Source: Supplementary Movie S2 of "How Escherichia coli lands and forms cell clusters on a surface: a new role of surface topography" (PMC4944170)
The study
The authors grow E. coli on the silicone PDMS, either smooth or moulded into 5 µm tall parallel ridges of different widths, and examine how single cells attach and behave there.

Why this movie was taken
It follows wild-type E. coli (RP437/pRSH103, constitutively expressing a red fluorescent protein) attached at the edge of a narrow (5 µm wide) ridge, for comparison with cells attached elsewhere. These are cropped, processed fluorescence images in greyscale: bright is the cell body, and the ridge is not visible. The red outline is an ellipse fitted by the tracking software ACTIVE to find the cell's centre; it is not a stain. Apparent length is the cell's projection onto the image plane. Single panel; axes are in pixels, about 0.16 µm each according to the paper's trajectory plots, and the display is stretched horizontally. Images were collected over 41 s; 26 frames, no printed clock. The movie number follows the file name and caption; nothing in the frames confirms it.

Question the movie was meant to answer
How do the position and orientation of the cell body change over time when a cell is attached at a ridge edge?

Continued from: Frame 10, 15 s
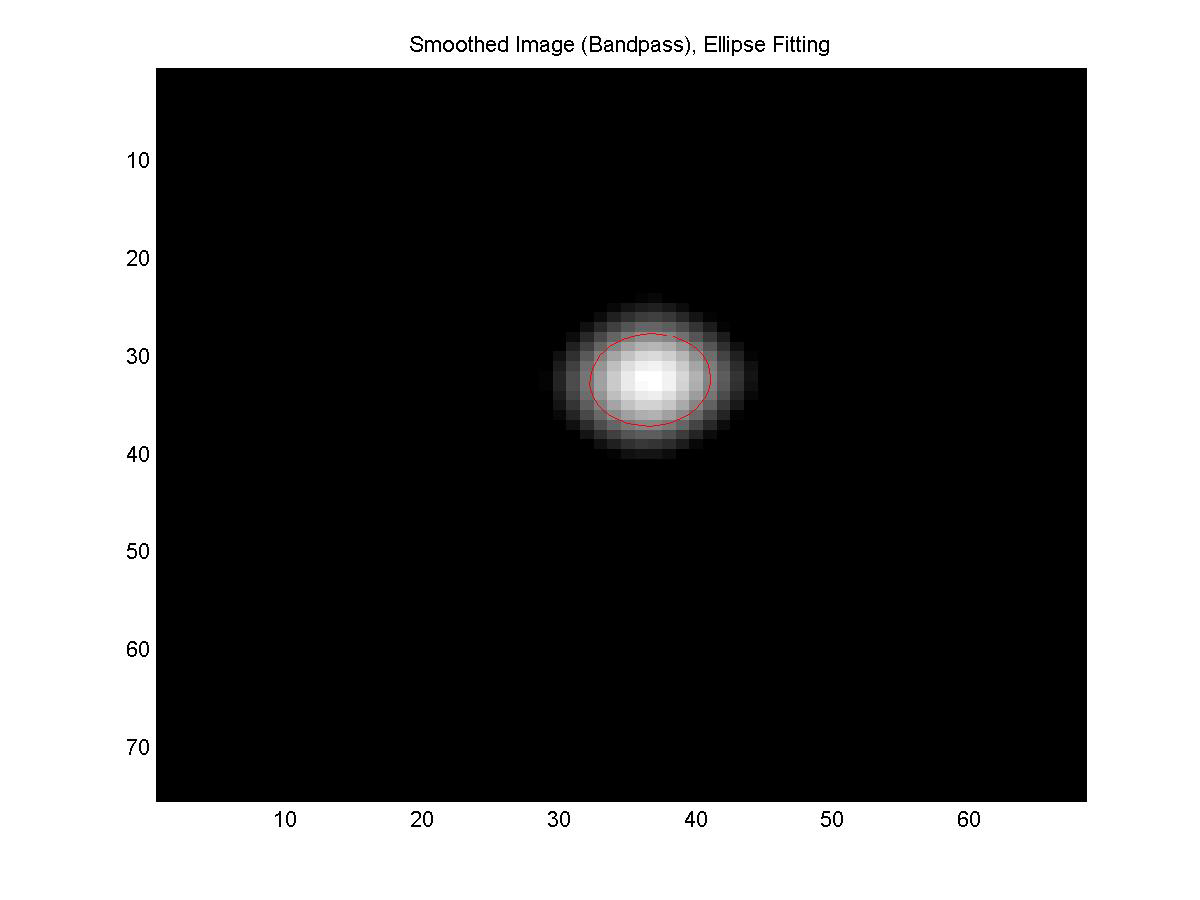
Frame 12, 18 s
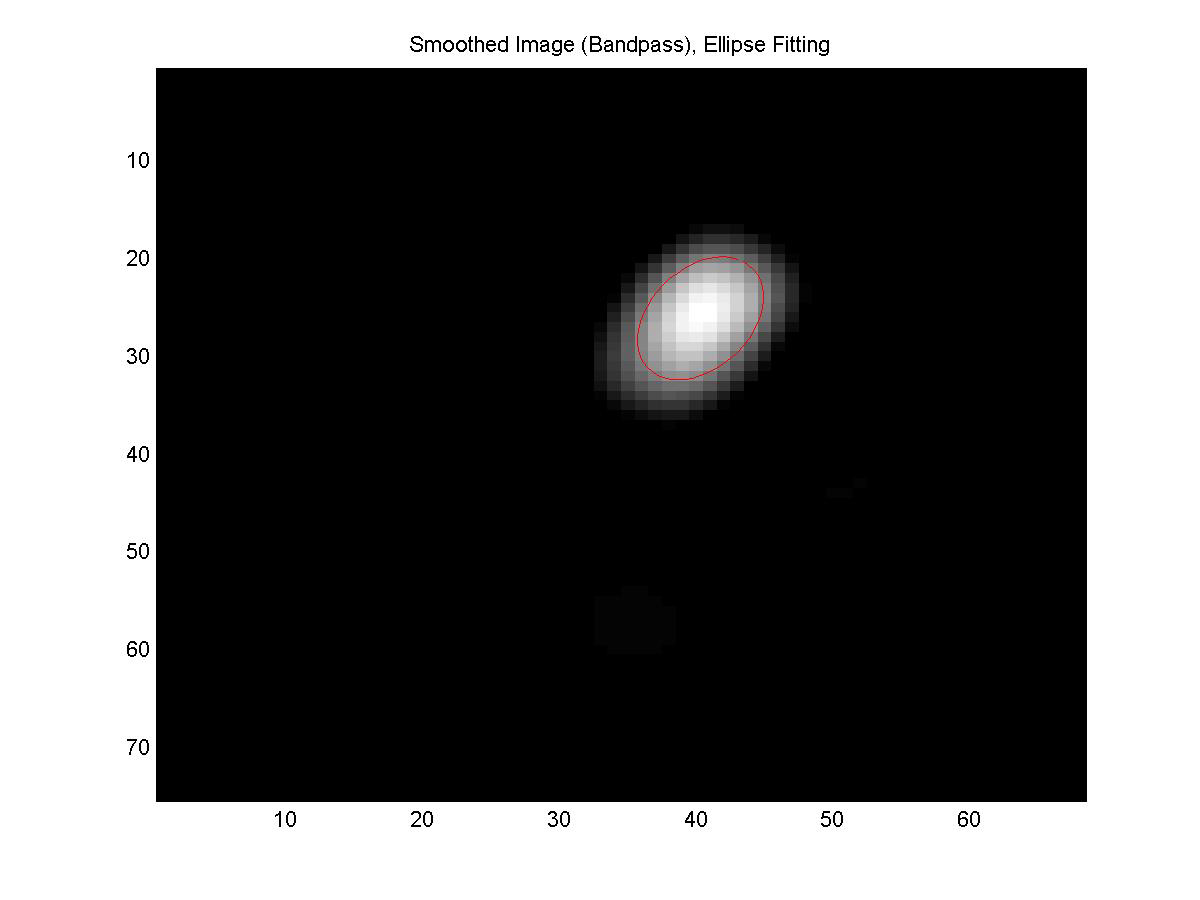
The cell stays reared up on the surface for about three seconds instead of dropping flat as it did early on. It leans slightly out of end-on, and the direction of lean turns by about 35° between 16 and 18 s. Its projection lengthens only from about 9 to 12 and then 13 pixels, against 28 when flat, so the long axis is probably still within about 15° of vertical. At so steep an angle, this turn takes only a small movement of the free pole.

The centre shifts about 0.9 µm by 16 s, then only 0.3 µm. So slight a lean about a fixed pole should move it roughly 0.3 µm, so the first step weakens my firmly held pole: the contact probably slipped or the tether flexed, unless defocus hides part of the body. The dimmer trailing side at 18 s allows that. A slow wobble driven by a motor would fit, but flow or thermal motion remains possible.

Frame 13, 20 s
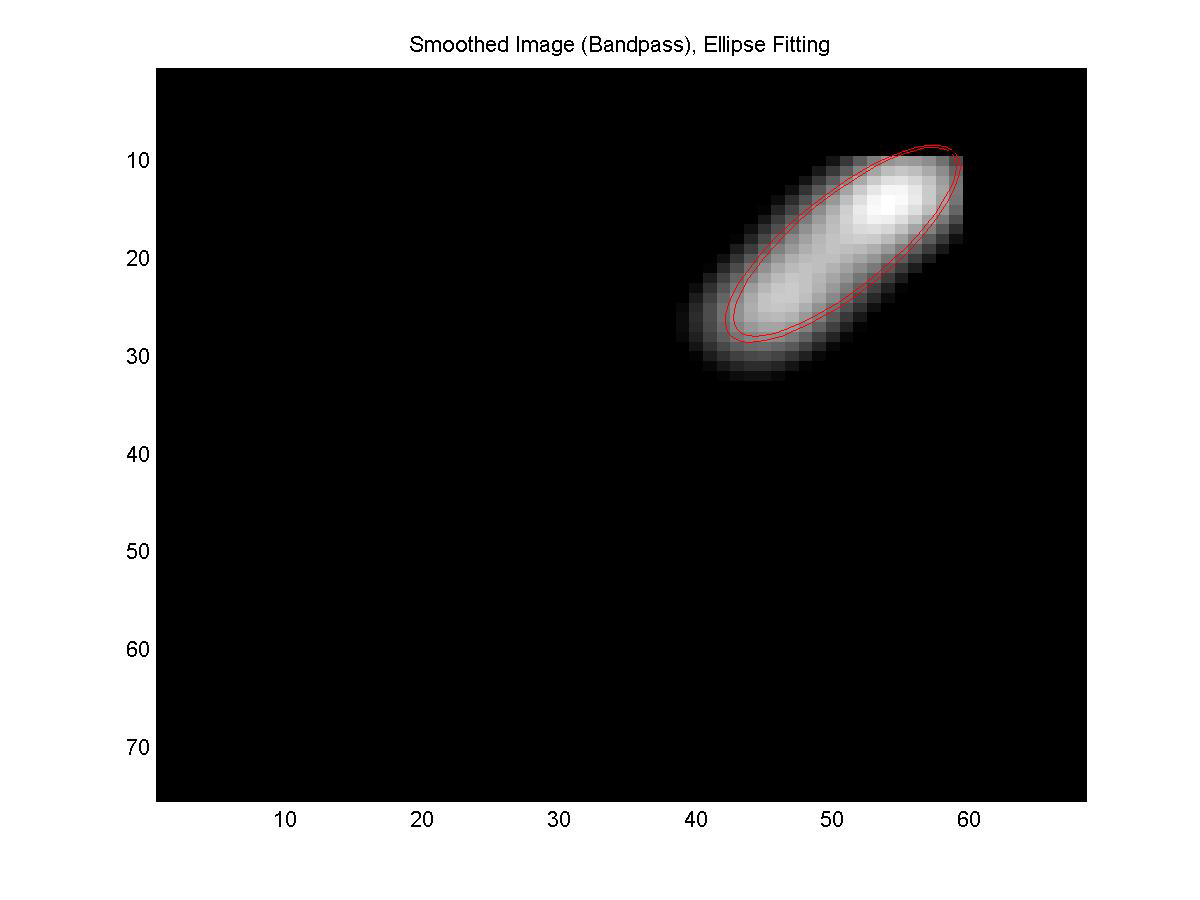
The cell has tipped back down from its reared position, ending about three seconds or more in which it stood near vertical. Its projection lengthens from about 13 to 25 pixels in one sampled step, so most of the 4.5 µm body again lies near the image plane. The new axis is within about 15° of the lean at 18 s, and the dimmer end remains on the same side, so the cell probably continued falling along that lean.

Its centre shifts about 2 µm, whereas pivoting about a fixed pole would account for only about 1 µm. Even the nearer end moves roughly 0.7–1 µm, further weakening a rigidly held pole and favouring a slipping contact or a long, flexible tether such as a flagellar filament. Flagellar torque could have tipped and dragged the cell, although flow could have helped.

The processed image cuts off the brighter end, making length, centre and residual tilt uncertain. The doubled outline is two fits to one body, not evidence of division.

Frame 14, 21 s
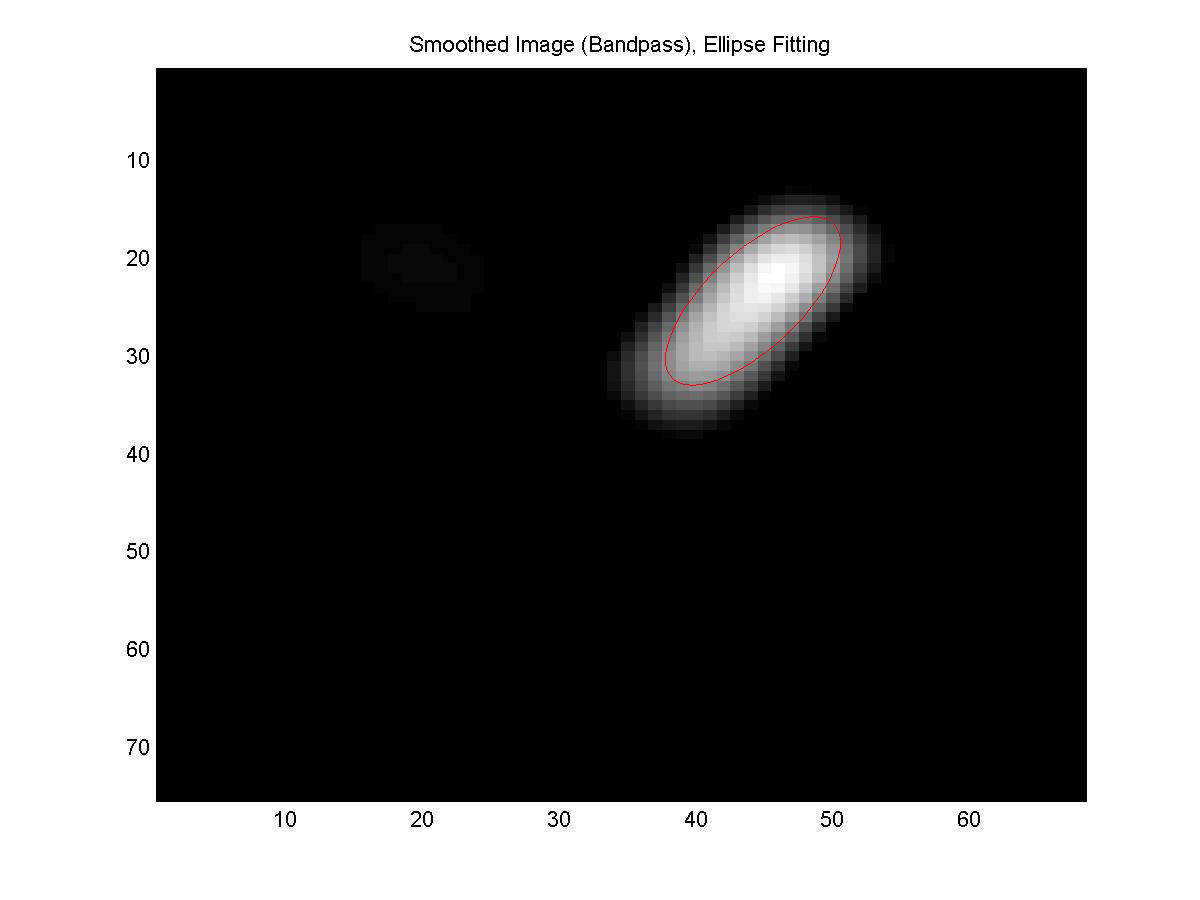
The cell does not settle after falling but begins tipping up again, drawing back along its own length. Its projection shortens from about 25 to 20 pixels in roughly a second. The earlier value was if anything too small, because that pole was cut off, so the shortening is real. Against 28 pixels when flat, the body is now probably tilted by about 45–55°.

The centre shifts about 1.4 µm toward the dimmer end, while the axis turns less than 10°. If the poles kept their sides, the brighter end moved nearly 2 µm and the dimmer about 1 µm. Tipping about a fixed pole would shift the centre only about 0.4 µm, so a slipping contact or flexible tether remains likely. A half-turn about a point some 0.7 µm off mid-cell is also possible.

Motor torque could drive this, perhaps with a change in rotation direction, but flow could too. The mid-cell dip has disappeared, further weakening the predivisional idea, though foreshortening could hide it.

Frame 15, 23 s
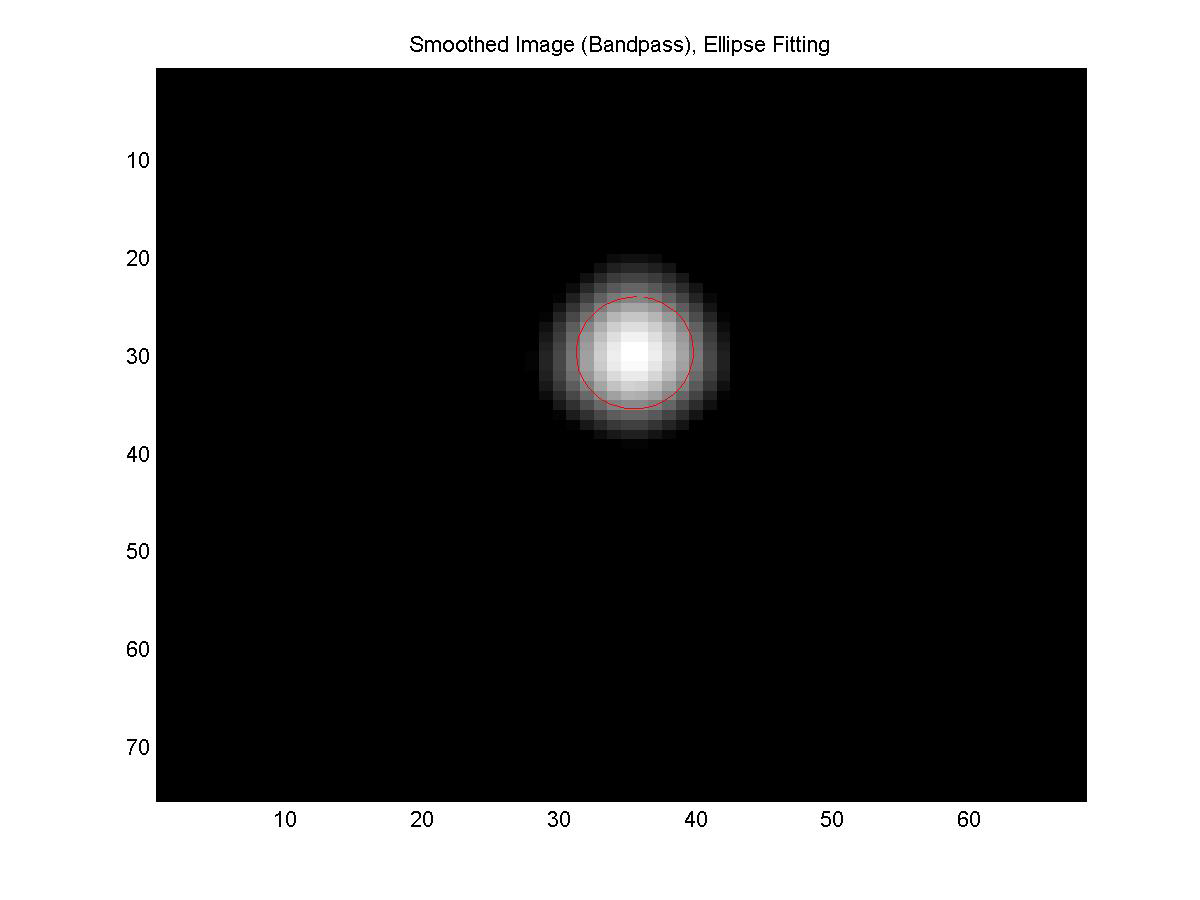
The cell completes the tipping begun at 21 s and stands almost on end again. Its projection falls to a nearly round spot about 1.8 by 1.4 µm, so the 4.5 µm body is probably within about 10° of vertical. It has now stood steeply three times, counting the brief tip at 2 s, when its projection was as short as at 18 s, and the longer spell at 15–18 s. Rearing is therefore reversible and repeatable, so the attachment does not keep the side wall pressed to the surface.

The centre moves about 1.6 µm, toward and somewhat to the side of the former dimmer end. Pivoting on that pole would account for only about 0.9 µm; the rest again favours a slipping contact or flexible tether. The dimmer-side pole is now the likelier one near the contact, whereas at 15 s it was the brighter-side pole. Because brightness follows focus, I cannot say whether the cell swapped held poles. Flagellar torque is a plausible driver, though flow and thermal motion remain possible, and whether the free pole points into the groove or the liquid is still unresolved.

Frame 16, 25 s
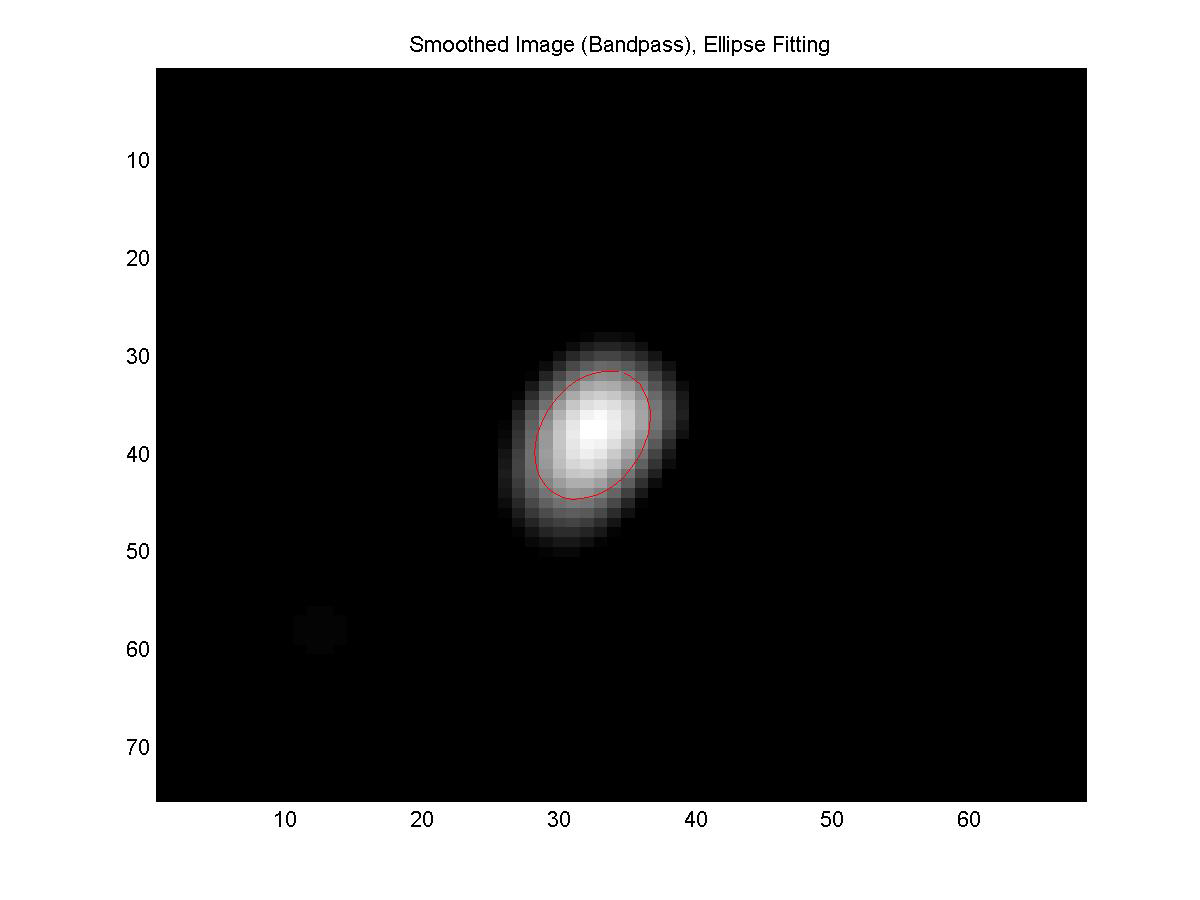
The cell shifts sideways while staying nearly upright, so its lower contact has probably moved or stretched. Its projection lengthens only from about 1.8 to 2.2 µm, which keeps the long axis probably within 15° of vertical, yet the centre moves about 1.4 µm. If one pole were fixed, even a lean reversed through vertical would account for no more than about 0.7 µm. This is further evidence against a rigidly held pole and favours a slipping contact or a long, flexible tether. The cell could also have dropped flat and reared onto its other pole between samples.

The shift runs roughly along the new lean, toward the slightly dimmer side, as expected if the free pole leads, although defocus may hide part of the body.

Flagellar torque remains a plausible driver, but I gave thermal motion too little weight: an untethered rod this size would diffuse about 1 µm in this interval, so a loosely tethered cell might make this single step without its motors.

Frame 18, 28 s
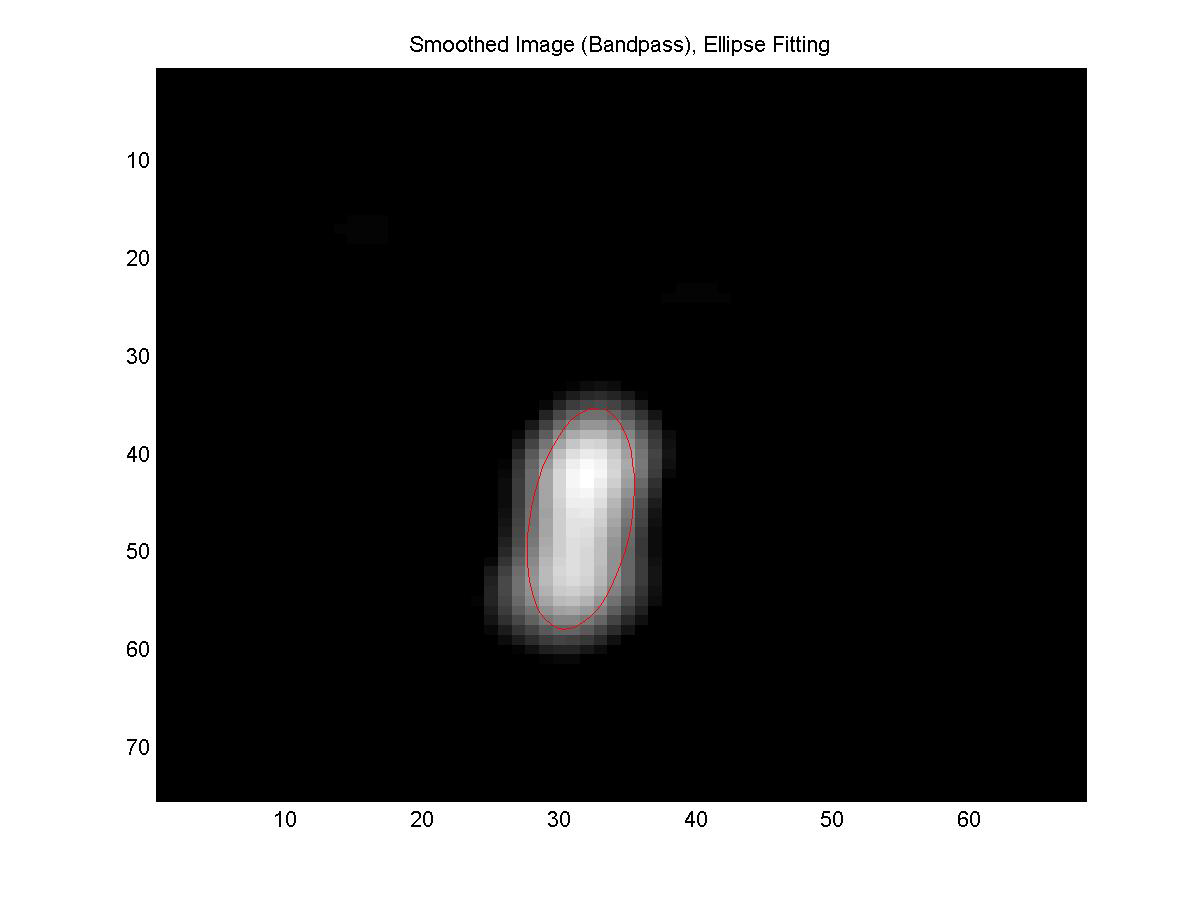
The cell drops from its near-upright posture and then sweeps around its brighter end, as if that end is held again. By 26 s its projection has lengthened from about 13 to at least 17 pixels. The fading outer end extends past the fitted ellipse, so that pole is probably still tilted out of focus. By 28 s the projection reaches about 23 pixels with more even brightness, so the body lies flatter.

The axis turns about 45° one way, then about 55° back. During the second swing the dimmer end sweeps nearly 3 µm while the brighter end moves only about 0.6 µm, placing the pivot close to that end. This tempers my slipping-contact reading: the tether can slip or stretch, yet at times it acts as a local hinge.

Flagellar torque could drive the swing, and a change in motor direction could explain the apparent reversal. A longer turn in one direction between samples, flow or thermal motion remains possible.

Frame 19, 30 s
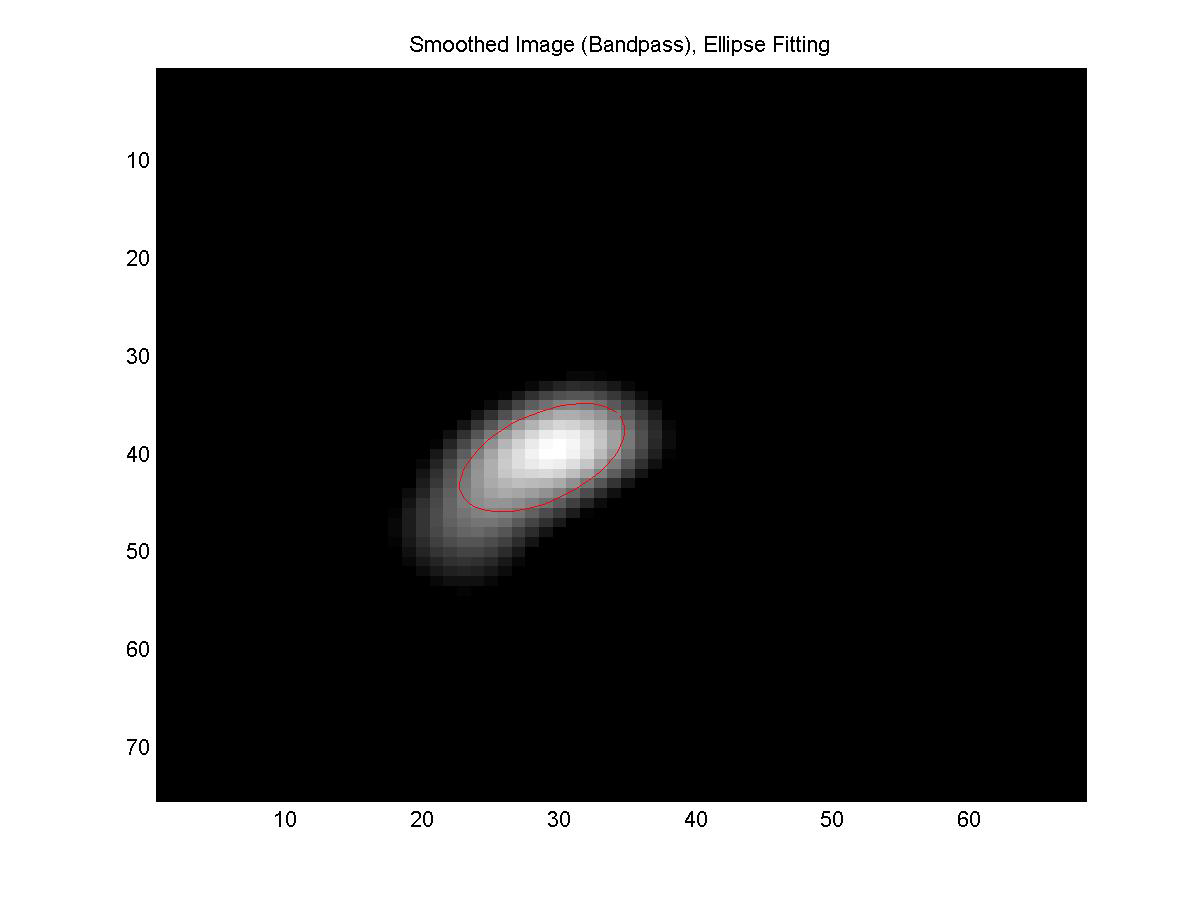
The cell keeps swinging about its brighter end while its dimmer end swings round and lifts or drops out of focus. The brighter tip moves only about 0.2–0.3 µm, while the dimmer end sweeps nearly 2 µm and the axis turns about 45°. This is the second consecutive sample with the pivot close to that pole, so the contact may now act more like a local hinge than the sliding tether of 13–25 s. With two poles to choose from and samples this sparse, though, one pole reappearing nearby twice could also be coincidence.

The fitted projection falls from about 3.6 to 2.3 µm, but the fit misses the dim tail. Counting that tail, the body spans perhaps 2.9 µm, a tilt of roughly 50–60°. The 1 µm shift in the fitted centre is therefore partly exaggerated. The tail's slight curve is probably defocus or movement during exposure, as the rod is stiff.

By my estimate, thermal motion would turn a pole-hinged rod this long by only about 10° between samples, so flagellar torque is the likelier driver if the hinge is real. Flow remains possible.

